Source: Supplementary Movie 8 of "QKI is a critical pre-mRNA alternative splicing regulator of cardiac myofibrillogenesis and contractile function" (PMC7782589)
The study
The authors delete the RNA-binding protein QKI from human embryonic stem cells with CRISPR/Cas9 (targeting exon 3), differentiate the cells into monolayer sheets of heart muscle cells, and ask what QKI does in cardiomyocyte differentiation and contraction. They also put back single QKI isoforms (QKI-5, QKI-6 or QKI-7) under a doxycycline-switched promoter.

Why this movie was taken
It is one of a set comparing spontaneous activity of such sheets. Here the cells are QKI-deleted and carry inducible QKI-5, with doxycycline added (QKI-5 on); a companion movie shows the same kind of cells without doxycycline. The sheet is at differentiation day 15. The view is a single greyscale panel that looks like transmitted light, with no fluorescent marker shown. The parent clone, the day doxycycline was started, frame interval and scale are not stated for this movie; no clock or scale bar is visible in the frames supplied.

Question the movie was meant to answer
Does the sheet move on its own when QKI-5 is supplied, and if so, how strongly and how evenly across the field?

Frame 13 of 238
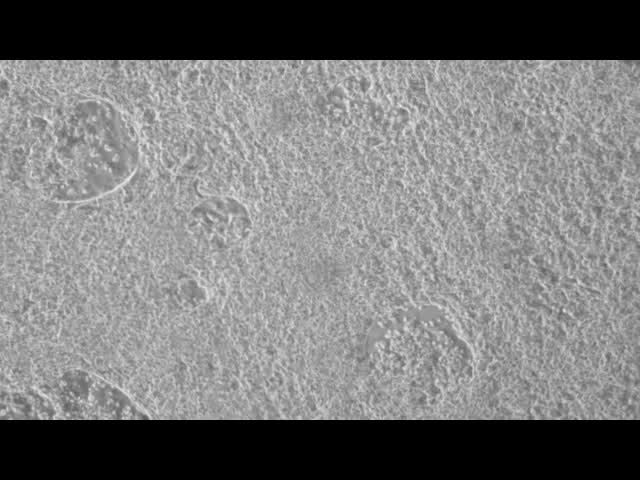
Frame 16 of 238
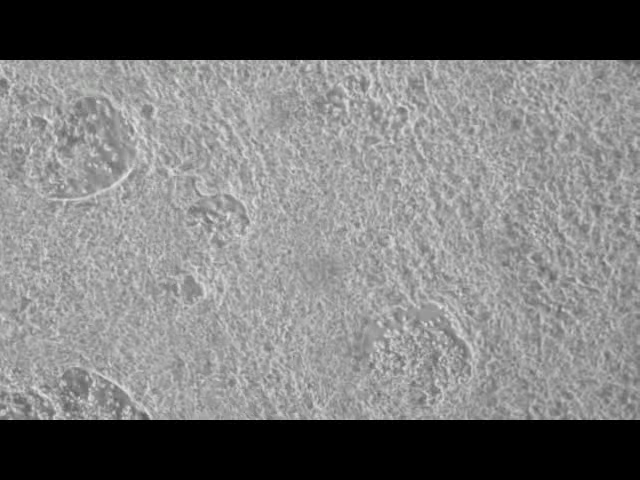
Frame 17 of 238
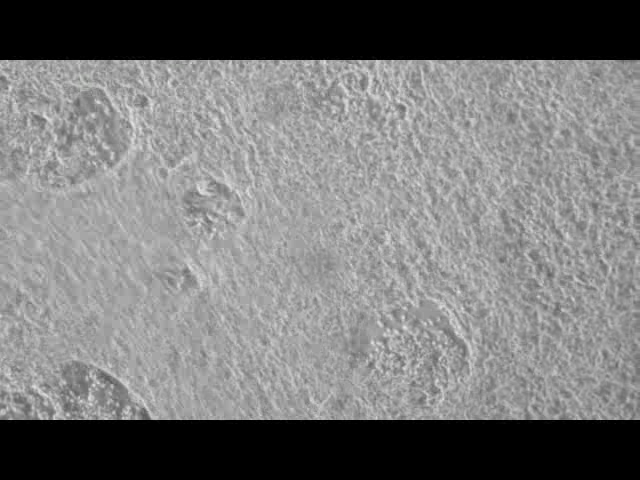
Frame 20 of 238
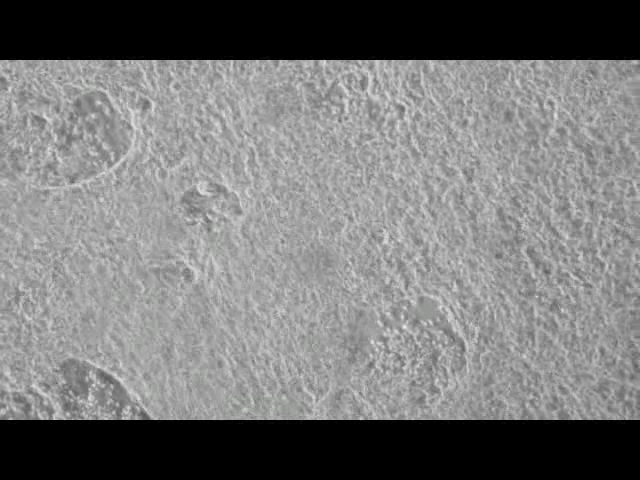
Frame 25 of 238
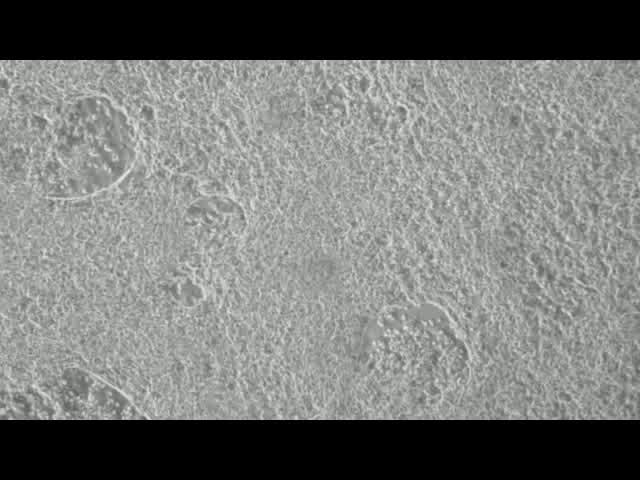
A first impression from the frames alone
The bridge takes two different shapes at similar overall displacement, and the hooked fold comes just before each jump. At post-twitch rest (frames 50, 102, 156, 204, 231) the middle opening has a low arched rim. Late in the inward return (frames 14-16, 41, 89-92, 116-118, 217-221) the largest opening sits at nearly the same position, yet the middle opening is round and a hooked fold stands beside it. At the jump the hook opens into a V. Local strain therefore does not simply follow sheet position; it depends on cycle phase. A small group of cells near the middle opening may still be contracted, or may already be contracting, before the main twitch. A passive viscoelastic crease that recovers late is the alternative. The shape also forecasts the next strong twitch.

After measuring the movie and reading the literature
A tissue fold traces the beat's double motion
In one beating sheet of human heart cells, a strip between two holes shears and folds shortly before each of nine strong twitches; the whole sheet is then on the return leg of a looping motion, so the fold does not by itself show that cells in the strip contract early.

First, what is missing: no calcium, voltage or force was recorded, so why the fold forms is untested. What is seen comes from one site in one movie.

The observation holds in 9 of 9 cycles. Three frames before each inward jump a small hook stands on the rim of the middle opening (template score at least 0.91); during rest the same rim is a shallow arch (never above 0.67). With the largest opening equally displaced along its main axis, the bridge is sheared by about -17% on the return leg (9 of 9) and +2% on the outward leg (8 of 8), and the opening is about 7% against 1% wider than at rest. The legs never overlap.

The 'same position', however, is the same in one direction only; sideways the tissue is still about 4 px off. Each cycle has two events: a slide to the lower right while right and lower centre shrink, then a fast jump to the upper left. This gives a loop, seen at 185 of 216 moving grid points. In every cycle the hook forms after the sheet has turned round, and the strip beside the opening never begins to shrink before that (0 of 9). I infer that pulls from elsewhere, differing in timing and direction, fold a weak strip between two holes.

Three results limit that inference. Position predicts the shape well in left-out cycles (R2 0.93-0.97), but phase alone nearly does too (0.85-0.93), so the fit cannot prove passive folding. Smooth interpolation from surrounding sheet leaves 0.84 px unexplained at the bridge, against 0.27-0.43 px in controls; this excess is equally present before the hook forms, as holes would give, yet local contraction remains possible. And strip shrinkage starts early in the return, before the sheet has come back 20%. A crease merely recovering late fits poorly, because shear grows away from its resting value. The hook is no useful warning: the earlier outward slide predicts the jump more tightly.

Clean loops of sheet motion appear in 3 of 5 other movies, including unedited H1 cells at Day 30, so a loop alone is not evidence of incomplete QKI-5 rescue. The paper describes this movie only as strong and synchronized, and its rescue figures show staining, blots and splicing. Multiphasic motion with neighbours stretching one another is known for monolayers on rigid plastic (PMC9299844). What remains new is a single local fold: modest interest, and a caution against one-dimensional motion traces.

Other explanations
(a) Local early or lingering contraction near the middle opening, as a needed contributor (about 18%). FOR: strip shrinkage reaches -0.025 to -0.033 before the jump in 9 of 9 cycles; residual local motion is about twice that of control boxes; the opening's top lags both neighbours in x; strip shrinkage begins before the sheet has returned 20% in 9 of 9. AGAINST: it never precedes the sheet's turnaround (0 of 9); the residual is not larger in the hook phase; the stripe extends below the opening.
(b) Passive crease recovering late on its own (about 8%). FOR: repeatable loop. AGAINST: the hook grows and bridge shear goes from -2.8% (-8) to about -17% (-4 to -1), away from the rest value. Viscoelasticity may still help shape the field-wide loop; relaxation time was not measured.
(c) Codec, focus or tracking artefact (about 2%): sharp median images, non-overlapping legs, independent templates agree. A slight tilt of the rim out of focus could change how the fold looks and cannot be ruled out.

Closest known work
Nearest, opened by keyword passages: PMC9299844. Same: hiPSC-cardiomyocyte monolayers on rigid plastic or glass show multiphasic motion despite uniform action potentials, modelled as stronger cells shortening while neighbours stretch. Differs: no fold or hole, no strain compared at matched displacement.
Also opened by passages: PMC7511828. Same: motion direction and relaxation order vary across a sheet; the centre may be passively stretched. Differs: no local fold.
Not opened (search results only): PMC8393947, early systolic lengthening in whole heart; PMC6018151 and PMC5717629, buckling of contractile or holey sheets, not heart cells.
Left as new: one repeatable fold between two holes whose shape differs on the two legs of the loop, in one movie.

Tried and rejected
Hook as forecast: rejected; its correlation with cycle length (0.86) is shared by the earlier outward rise (0.90). Bridge as the only place with a loop: rejected, 185 of 216 points. Position regression as proof of passive folding (my own first argument): withdrawn, phase alone does nearly as well. Smooth passive interpolation as a full account: failed, residual 0.84 px against 0.27-0.43 px in controls. Crease recovering on its own: disfavoured. Genotype comparison of loops: not attempted, amplitudes differ more than tenfold (0.18 px in Movie 7, 4.4 px in Movie 8) and scale is unknown. The multi-movie flow run printed nothing; its saved flows were reused and the sixth finished in a check.

